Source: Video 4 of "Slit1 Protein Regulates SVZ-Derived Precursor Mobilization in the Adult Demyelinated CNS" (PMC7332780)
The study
The authors use Slit1 knockout mice to ask whether Slit1, a secreted guidance protein, has a role in the behaviour of neural precursor cells (NPCs) from the subventricular zone, in the brain after demyelination and in culture.

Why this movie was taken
It belongs to the culture migration assay. NPCs from cerebral hemispheres of newborn (P1) mice were selected with anti-PSA-NCAM magnetic sorting and plated on poly-ornithine/laminin, as neurospheres or as dissociated cells; the frames here look like dissociated cells. Single greyscale transmitted-light panel, no fluorescent marker shown. The genotype is not labelled: either Slit1+/- (control) or Slit1-/-; file order might suggest Slit1-/-, but this is unsure. Methods give 12 h of filming with a frame every 15 min, but the file's frame count does not clearly match this, so the interval is uncertain. No clock or scale bar is printed.

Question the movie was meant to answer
How do individual isolated NPCs of this genotype move over time, in speed and direction?

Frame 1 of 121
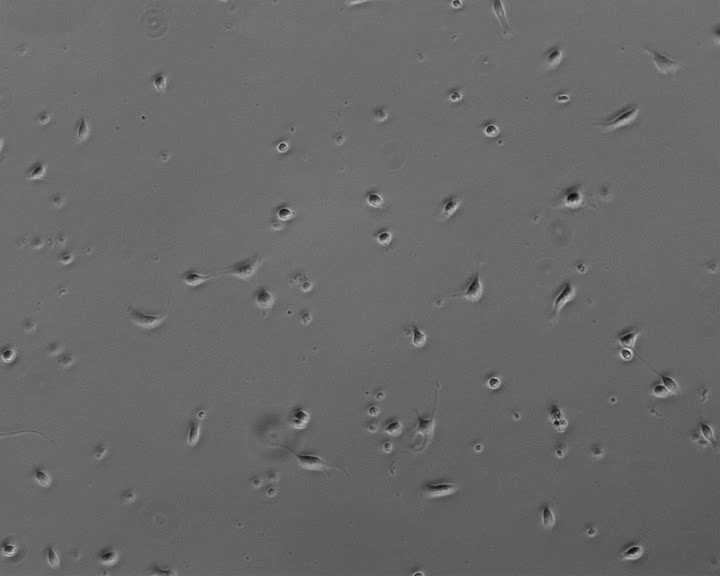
These are neural precursor cells from newborn mouse cerebral hemispheres, selected for PSA-NCAM, the polysialylated adhesion molecule typical of migrating neuroblasts and other immature neural cells. In such cells, integrins grip the laminin while actin drives protrusion at the front; a leading process explores, and microtubules and myosin bring the nucleus and soma after it, often in jumps. Slit1 is secreted and acts through Robo receptors, which in other systems adjust the cytoskeleton and usually repel. Since neuroblasts can make Slit1 themselves, losing it could alter motility even in isolated cells, but the genotype is unlabelled, so this movie alone cannot show an effect.

The cells have already attached and are at mixed stages of spreading. Several are polarised, with an elongated soma drawn into one or two tapering processes; others are flatter, with broad or several-pointed edges, possibly glial-like or multipotent precursors. Compact, refractile round cells are probably weakly attached, dying or preparing to divide, and the smallest bodies are likely dead-cell remnants. Most cells stand well apart, so contact should guide them little, yet a few are paired, including two joined by a long, thin process. Shape suggests possible axes of travel, but a single frame cannot reveal speed or direction.

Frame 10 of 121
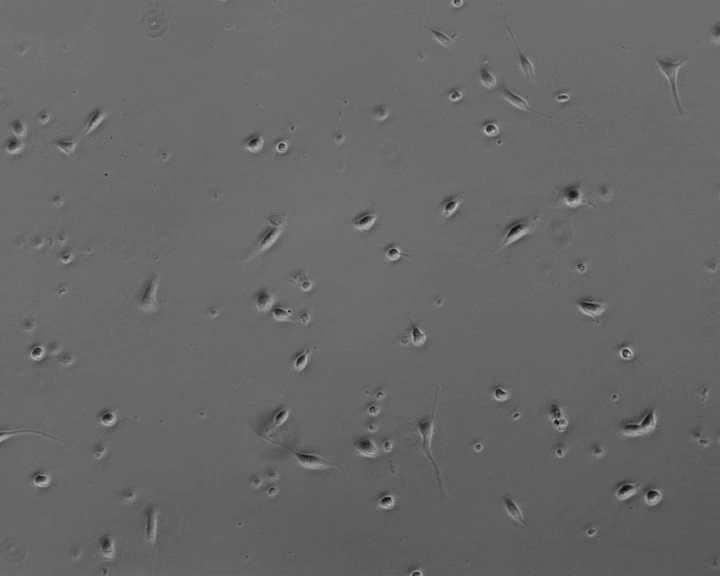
Many precursors are migrating on the laminin by several body lengths, in differing directions, so motility looks individual rather than driven by a shared cue. Between paired cells, the upper one leaves the round body beside it and travels along the process toward its partner; the two now touch. Its soma probably follows adhesions already laid down, though pulling by the process could contribute. Another cell loses its trailing process and turns before moving off, consistent with adhesion release at the rear and repolarisation.

Extension and translocation are separable: one multipointed cell slims and grows a long second process while its soma hardly moves. Many round cells stay put, but one has begun moving with a changed shape, so roundness can be a reversible pause. One compact cell's site has given rise to two separated bodies, either daughters or an overlapping pair parting. Two of every five frames repeat the one before, so these ten frames hold only six separate views, and the field-wide stalls are not pauses by the cells.

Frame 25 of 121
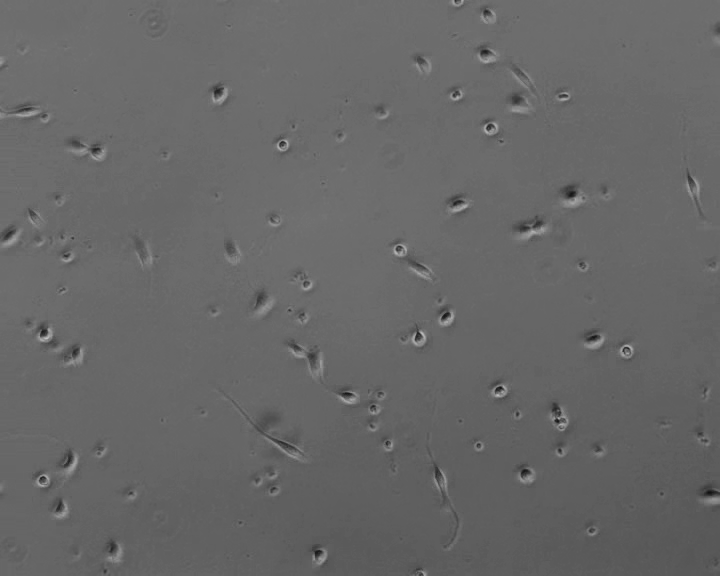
The precursors keep migrating individually, and their speed tracks their shape. Compact cells cross many body lengths and reorient often, while long bipolar cells advance slowly and persistently. The three-pointed precursor becomes a two-process spindle and travels along its former lower process, as if one protrusion had won control of polarity. The long bipolar cell moves its soma down its leading process, whose tip extends and curves. A third keeps its long process and creeps along it. Immobile round bodies hold position, so drift is not the cause.

Contacts are mostly brief: the pair noted earlier separates, staying joined by a thin link as it does so, and another cell touches the bipolar cell's process, then leaves. Three cells meanwhile form a loose, moving line, a hint of chain-like contact.

One elongated cell divides. It rounds into a bright sphere, becomes a tight doublet, looks round again as the daughters pile together, then flattens into a two-lobed pair. A neighbouring spindle touches it only after the doublet has formed and withdraws before it flattens, so a collision does not explain the two lobes.

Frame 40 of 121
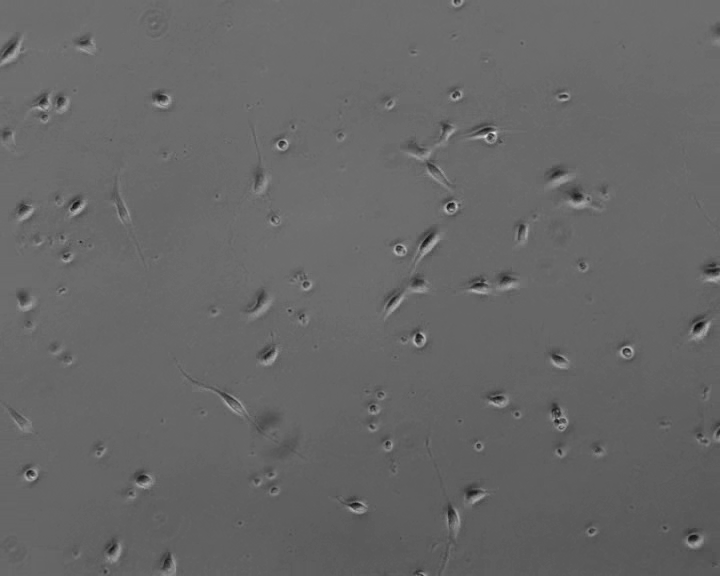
The precursors now touch more often, yet their contacts stay temporary, suggesting adhesion weak enough to let cells slide past one another. Several converge near a stationary round body, stretch end to end into a short line, then rearrange into a looser cluster. The earlier three-cell line breaks up, and its members probably contribute to new contacts nearby. SVZ neuroblasts migrate in chains in vivo, and PSA-NCAM may allow this sliding, but chance meetings could also explain these groups.

The two-lobed pair separates at once into two motile cells, completing the division: the daughters resume migration within one new view of flattening and leave in different directions.

Long bipolar cells remain slow and persistent. One advances its soma toward its long process while that tip extends and a trailing process draws out behind; another moves its soma forward with its thin rear process still attached. At the field's edge, a soma leaves view while its trailing process remains, consistent with slow rear release.

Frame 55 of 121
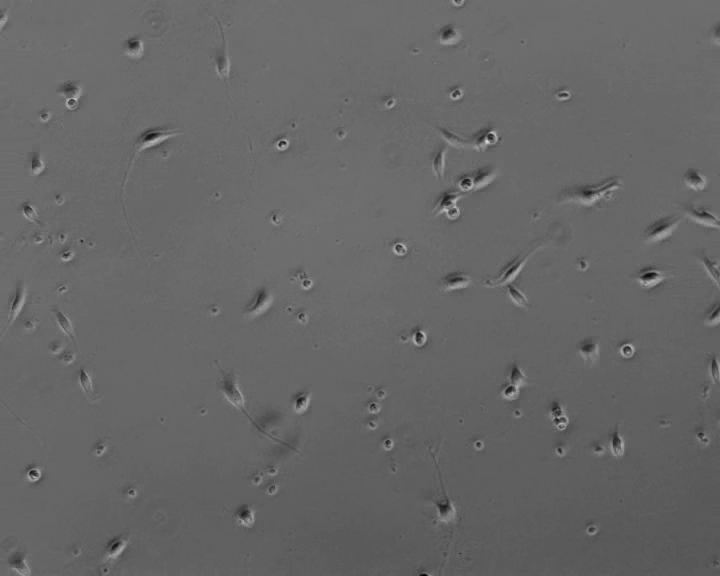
The long bipolar precursors now look less slow than before: two carry their somata well forward, by different routes. One follows its straight leading process for several soma lengths, apparently leaving only faint trailing strands. The other bends sharply and turns near its former upper tip, while a long rear process stays stretched behind it; probably the front has repolarised before rear adhesions released. A third shortens its upper process and now has a more prominent opposite one, with little net advance, so elongation alone does not guarantee travel.

In the crowded group, an elongated cell shortens into a bright sphere, becomes two-lobed and then flattens, probably a second division, although an overlapping neighbour hides the daughters. A bright round body nearby shifts away and then returns while attached to stretching neighbours. Migrating cells probably tow it, so a round cell's movement need not be its own motility. A further round body appears late at the end of an elongated cell, so it is probably part of a cell rounding up.

Contacts remain transient: compact cells touch the stationary lower bipolar cell and a flat cell, then leave. The flat cell stays put but lengthens an arm, again separating protrusion from translocation.

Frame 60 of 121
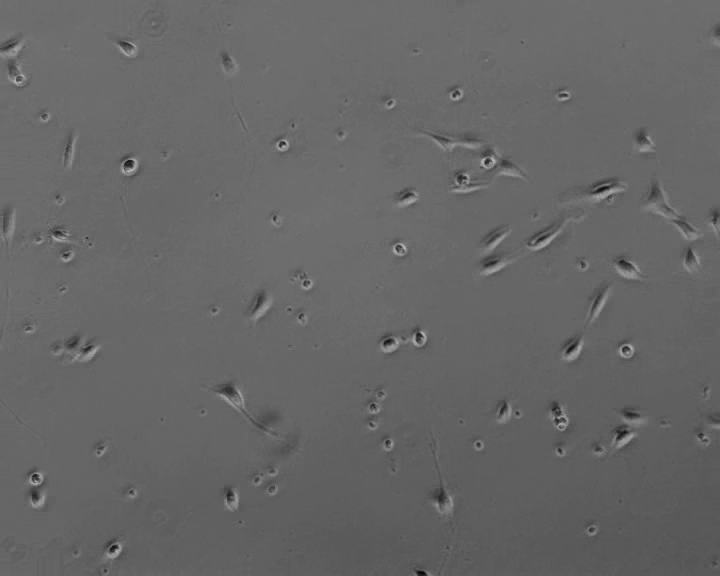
The clearest change is a switch from migration to rounding. The bipolar precursor that had turned while its long rear process stayed stretched keeps that shape until late in the interval, then, within a single new view, draws in both ends and becomes a compact, bright sphere, shifted about one cell-body length toward its old rear, with a faint strand along the former process path. The strand is probably membrane still stuck to laminin, and the backward shift suggests recoil. Entry into mitosis, a reversible pause or collapse could each explain the rounding; no division is visible yet.

Contacts continue to form and loosen. Two compact precursors that were apart meet, then stretch away from each other while a thin process still joins them, so the link comes from contact rather than from a division here. Cells in the crowded group briefly align end to end, then break the line within a couple of frames, again fitting sliding adhesion.

The spindle near the flat cell moves its soma along its upper process, while the flat cell stays put.

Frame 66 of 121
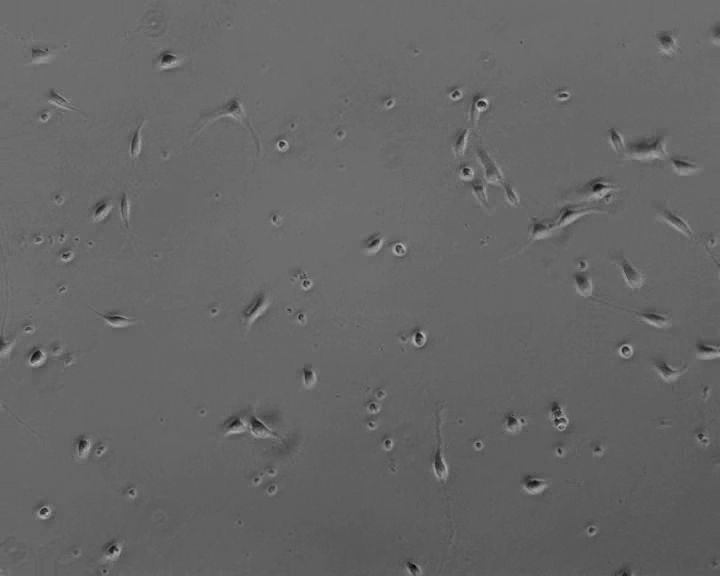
The rounded bipolar precursor has divided, which settles the previous note's uncertainty in favour of mitosis. The bright sphere becomes a tight doublet tilted roughly 35 degrees from the mother's old process, then two spindle-shaped daughters end to end along that process path, which respread and move apart. The axis is therefore corrected after cleavage. In other cells, retraction fibres left during rounding guide daughters back into the mother's footprint (PMC7614879), and that is probably happening here. Division interrupts migration only briefly, and PSA-NCAM selection has not excluded dividing cells.

Elsewhere, processes continue to set routes. Near the upper field, another bipolar cell brings its soma toward its long process and grows a second long arm, opening a competing direction. The flat cell's spindle-shaped neighbour keeps following its upper process until it lies against the flat cell, with a compact cell at its rear. One long-process cell lower down also carries its soma along its process while a compact cell arrives beside it.

Two cells stay joined by a lengthening strand as they part. The crowded group loosens, and its bright round body shifts away beside an elongated cell, again fitting towing.

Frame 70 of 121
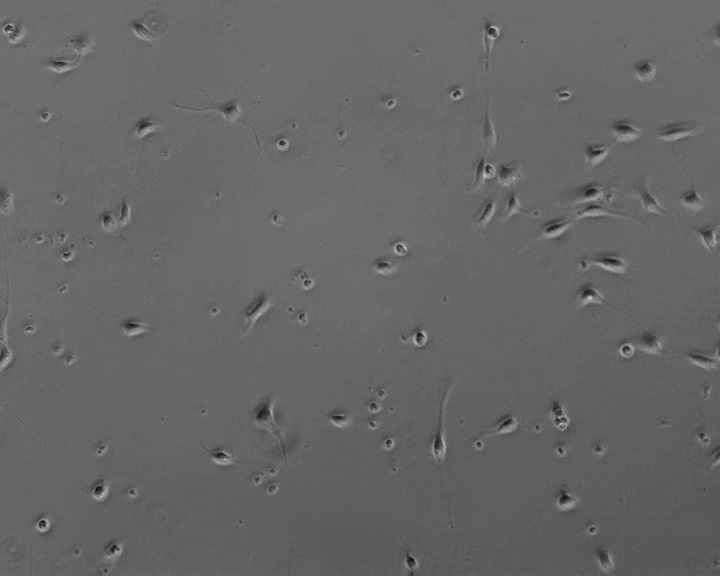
The precursors briefly line up and let go again, which extends the evidence for weak, sliding adhesion. In the upper right, the broad cell and its two neighbours join end to end, then stand apart as three separate cells; a second short line near the stationary round body also forms and loosens. These could be brief chains, but chance collisions remain possible.

In the crowded group, an elongated cell advances upward with the bright round body still beside it, and a thin process stretches back to the group. This strengthens the towing interpretation.

In the upper-field bipolar cell, the newer arm swings and straightens while the other thins and the soma hardly moves. Tension along weakly anchored processes could explain this before a direction is chosen. The lower bipolar cell instead extends its upper process and moves its soma slightly after it, while a rear strand persists. Nearby, a compact cell elongates toward a small body, again showing reversible rounding.

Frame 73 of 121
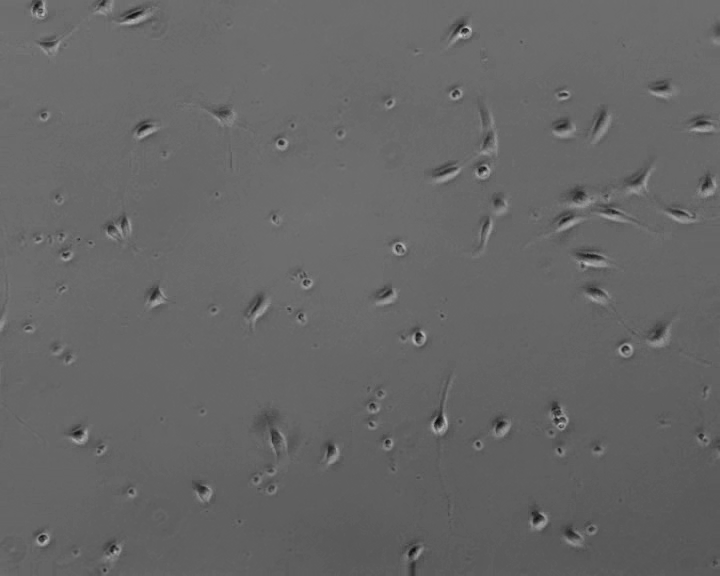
The precursors again separate process placement from cell-body movement. The lower bipolar cell draws its soma up its leading process by about a body length while the tip advances only slightly, so the process shortens; the thin rear strand stays attached. Its cell body is probably being pulled or pushed by microtubule motors and actomyosin, as in neuroblast nucleokinesis, although the nucleus is not resolved. The multipointed cell to its left likewise carries its soma down its lower process. The upper-field bipolar cell instead loses prominence in its long arm and extends a straight one downward with little net advance, so polarity still looks unsettled.

In the crowded group, an elongated cell leaves while the round body beside it stays nearly still. The other round body keeps accompanying the cell that moved upward as that cell turns, which supports towing there but shows that attachment varies. Elsewhere, thin processes still link cells, including a pair near the stationary round body, so some contacts outlast brief collisions.

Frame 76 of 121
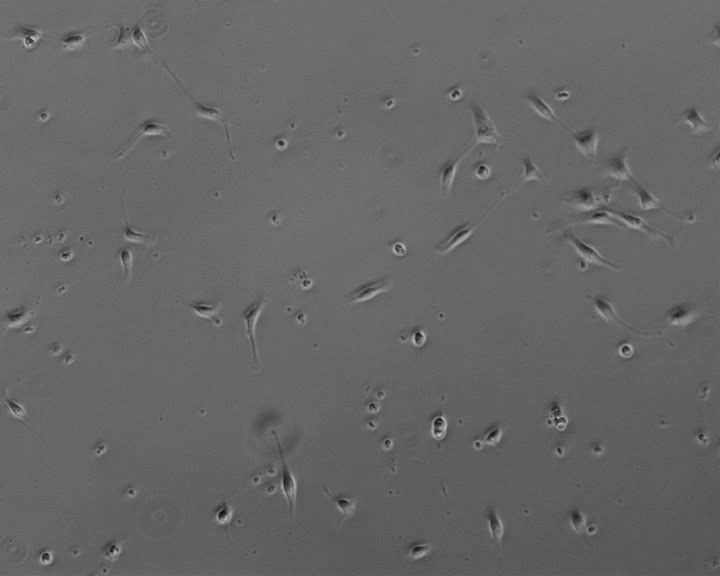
The lower bipolar precursor has switched from migrating to rounding and now appears to be dividing. It withdraws its long upper process, becomes a bright, compact body, then a tight two-lobed one at almost the same site, while only fragments of its rear strand remain. This resembles the earlier division, though separate daughters are not yet visible. The process shortening I linked to nucleokinesis in the last note may therefore have been partly pre-mitotic retraction.

Elsewhere, contacts become tethers. In the upper right, two compact cells meet, then part with a thin process between them; a pair below the stationary round body likewise stretches apart along a fine, kinked strand. Adhesion at process tips probably outlasts contact between somata, although retraction fibres could look similar.

The upper-field bipolar cell now has a long arm opposite its downward one, and its soma shifts slightly toward it, still without clear commitment. By contrast, the multipointed cell becomes a spindle and moves on downward, trailing a long process.

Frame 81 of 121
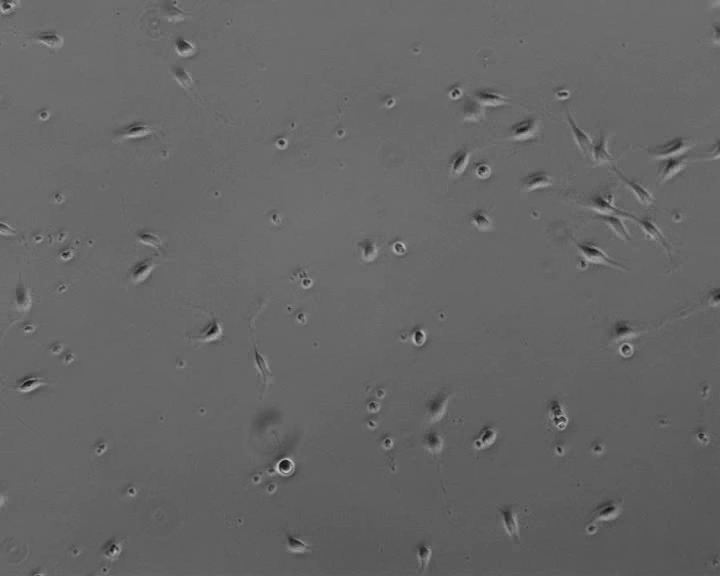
The lower bipolar precursor completes its division, confirming the suspected mitosis: its two-lobed body, already in line with the mother's process, resolves into two daughters that respread and part. The lower daughter has a long process along the mother's rear-strand path, again suggesting that adhesions left behind guide respreading. To its left, a spindle-shaped cell that was trailing a long process withdraws it within about a frame and becomes a bright sphere. It stays round; mitotic entry is likely, but no division is visible yet.

The upper-field bipolar cell now favours one direction, moving its soma steadily up its longer arm as the opposite one fades.

Tethers have different fates. The pair near the right-hand edge stays joined by a lengthening strand, whereas the long link between two other cells disappears as both become compact. The broad cell in the upper right separates into two bodies without rounding, so it was probably two overlapping cells rather than one.

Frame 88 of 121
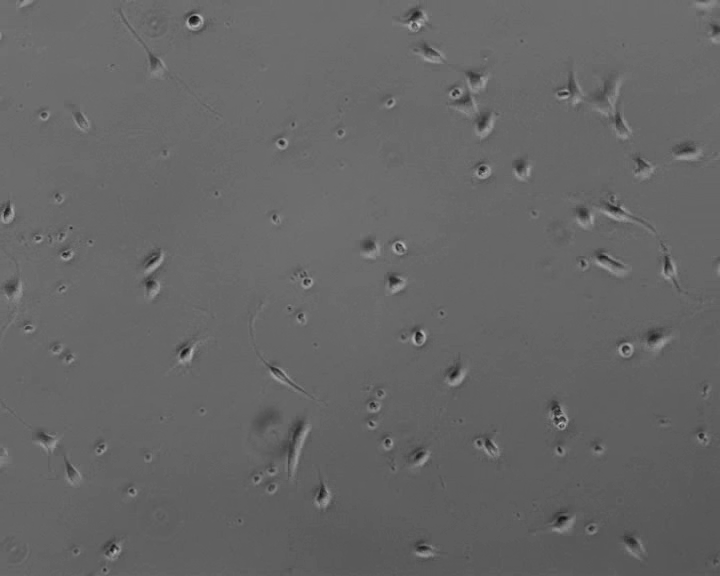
The precursors keep cycling between migration and division. In the crowded group, an elongated cell retracts into a bright sphere, becomes a tight pair of refractile bodies, then flattens into a two-lobed form, while the small body beside it stays in place. Mitosis best explains this sequence, although the two daughters have not yet parted. The sphere lower in the field becomes two-lobed across its former long axis, looks round again, then spreads into a broad body elongated roughly along that axis. The order matches the earlier divisions, so the broad body is probably two daughters side by side, turned back toward the mother's axis, but their separation is not visible. Near the upper edge, another motile cell rounds up, perhaps for mitosis.

Long-process cells extend again: one left of centre keeps its curved rear process while growing a straight one ahead, with modest soma advance. In the crowded group, two cells remain joined as the lower moves away, stretching their link; the upper one is probably the former flat cell, now drawn out into a spindle. The end-to-end line above breaks and its members regroup. Contact duration therefore varies widely, even between neighbours.

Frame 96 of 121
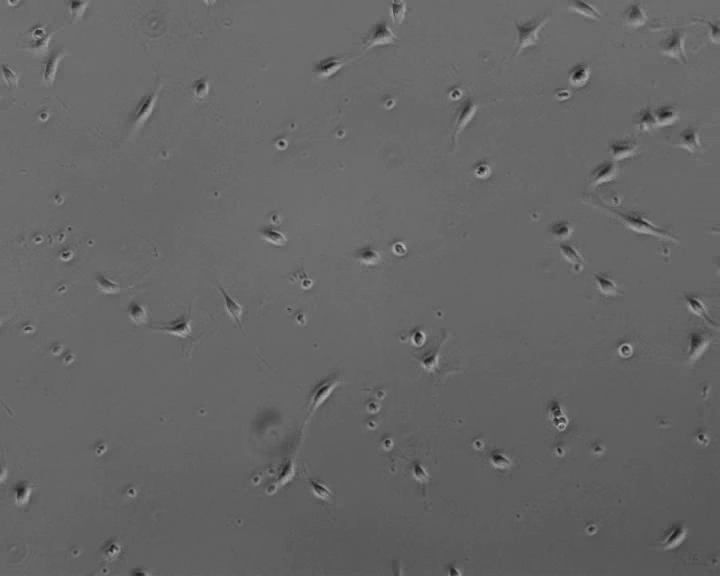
Three of the rounded precursors now complete division. In the crowded group, the two-lobed body stretches into two linked spindles, which part. Lower in the field, the respread body separates along its length into two cells joined by a long, thinning process, while a neighbour pushes in and moves away again; this makes mitosis much more likely than simple rounding. Near the upper edge, the sphere becomes two bodies end to end, and one moves down into the field as the other appears to leave it.

Polarity proves reversible. The upper-field bipolar cell shortens its long arms and travels back down. The curved-process cell also reverses, drawing its soma back along its former rear process as the front withdraws; retained rear adhesions probably made this an easy route.

The large spindle in the crowded group begins a slow, straight advance down its lower process, by most of a cell-body length, while the tip of its rear process stays fixed. Smaller cells touch it, lose contact and line up near that tip, again suggesting sliding adhesion, with chance encounters possible.

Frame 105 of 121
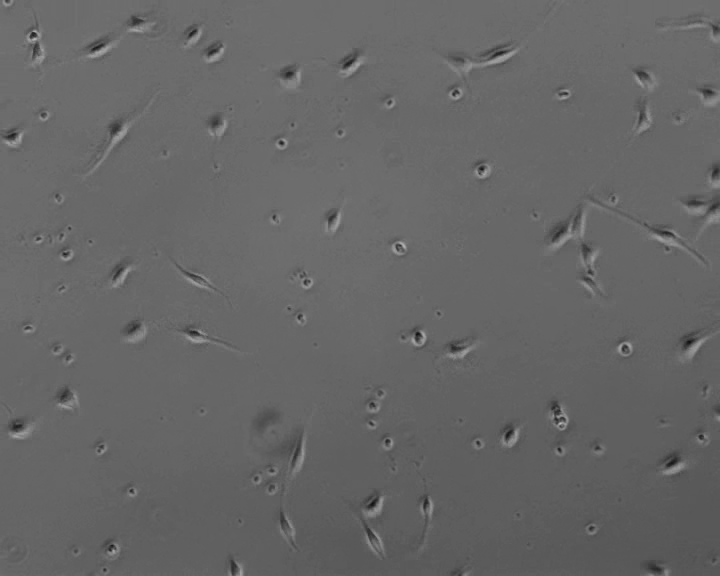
The crowded precursors now build their clearest chain so far. Cells meeting near the upper tip of the large spindle join others below, first as a branched group and then as a line of four or so running down from that tip. The spindle itself keeps migrating away from them: its soma advances about one cell-body length while the rear tip stays fixed, so the rear process lengthens by more than half. Any anchor is therefore the stuck tip rather than a stationary cell, and chance crowding remains possible. At its front the spindle meets another cell, then releases it, so adhesion still looks weak and reversible.

The lower pair from the earlier division stays linked: one daughter moves away downward, and the other carries its soma down the same path. The link, or adhesions beneath it, probably guides the follower.

Process layout keeps changing. Toward the upper left, a spindle regrows two long arms with modest net movement, whereas the reversed cell left of centre goes on travelling up its former rear process, with a thin strand behind. Two many-pointed flat cells, one beside it and one near a stationary round body, draw in their arms, lengthen and begin to move. No clear new division appears.

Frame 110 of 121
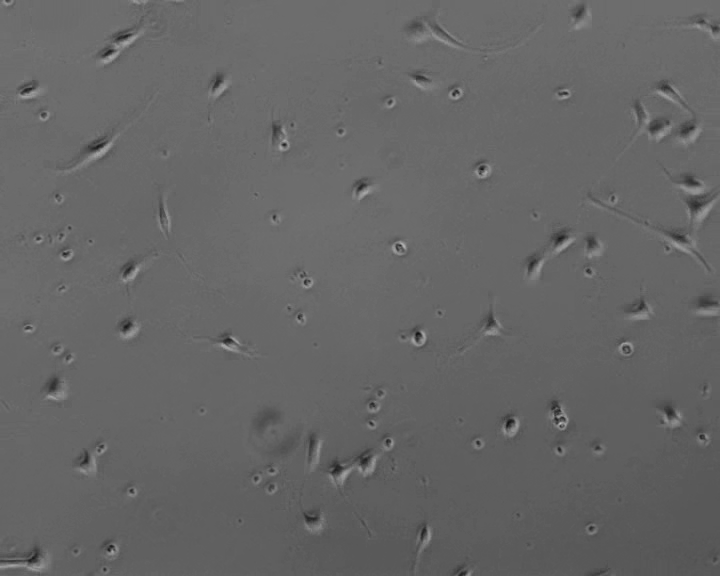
The precursors take the chain apart, so any anchoring at the large spindle's rear tip was temporary. The lowest cell leaves first, exposing a small round body beneath the line. Three cells then stay in a branched group near that tip before they too come away, two still joined end to end. The spindle creeps on by about half a cell-body length, stretching its rear process further, while a broad cell presses against its soma. Meanwhile another cell travels up to join the upper-right pair, so groups probably form and dissolve by members trading contacts, though chance encounters could do the same.

Polarised travel continues. The spindle left of centre keeps to its reversed course, trailing a long process along its old route. Near the upper edge, a long-process cell and its touching neighbour shift together, the former drawing a long, curved rear process behind it.

The linked daughters no longer follow each other: the lower broadens, while the upper approaches and then backs away along the strand, weakening the guided-follower idea. No clear new division appears.

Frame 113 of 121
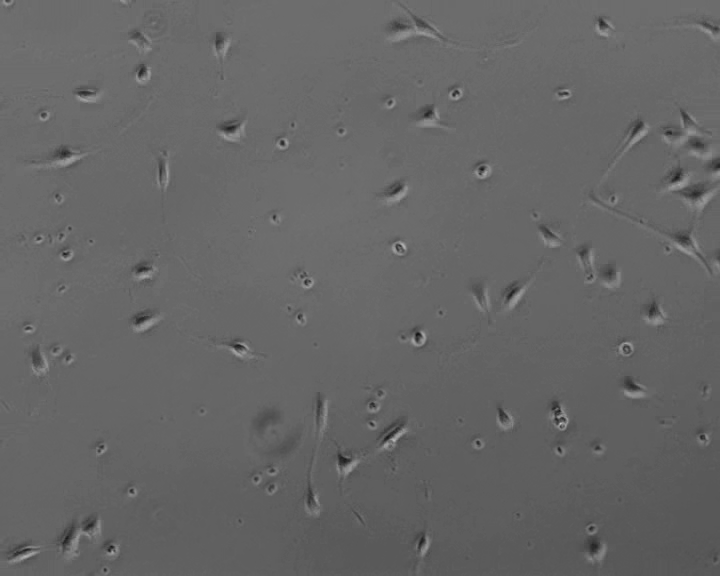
The precursors resolve two-ended shapes into directed travel. Toward the upper left, the spindle that had regrown two long arms now carries its soma steadily along the lower one, while the opposite arm thins to a faint strand. The three-pointed cell near the crowded group also releases its long lower process, becomes a short spindle and moves off the other way, leaving only a faint trace. Rear adhesions are probably letting go as one front wins.

The two cells last seen joined end to end part. One first packs against its neighbour, then this block separates into individual cells, one of them over the small round body. The other draws away with a thin process still pointing back. The large spindle stays put.

The linked daughters now move in the same direction: the upper advances, and the lower elongates and moves up the thickened link. Following is therefore intermittent, perhaps along the link or by tension. No clear new division appears.

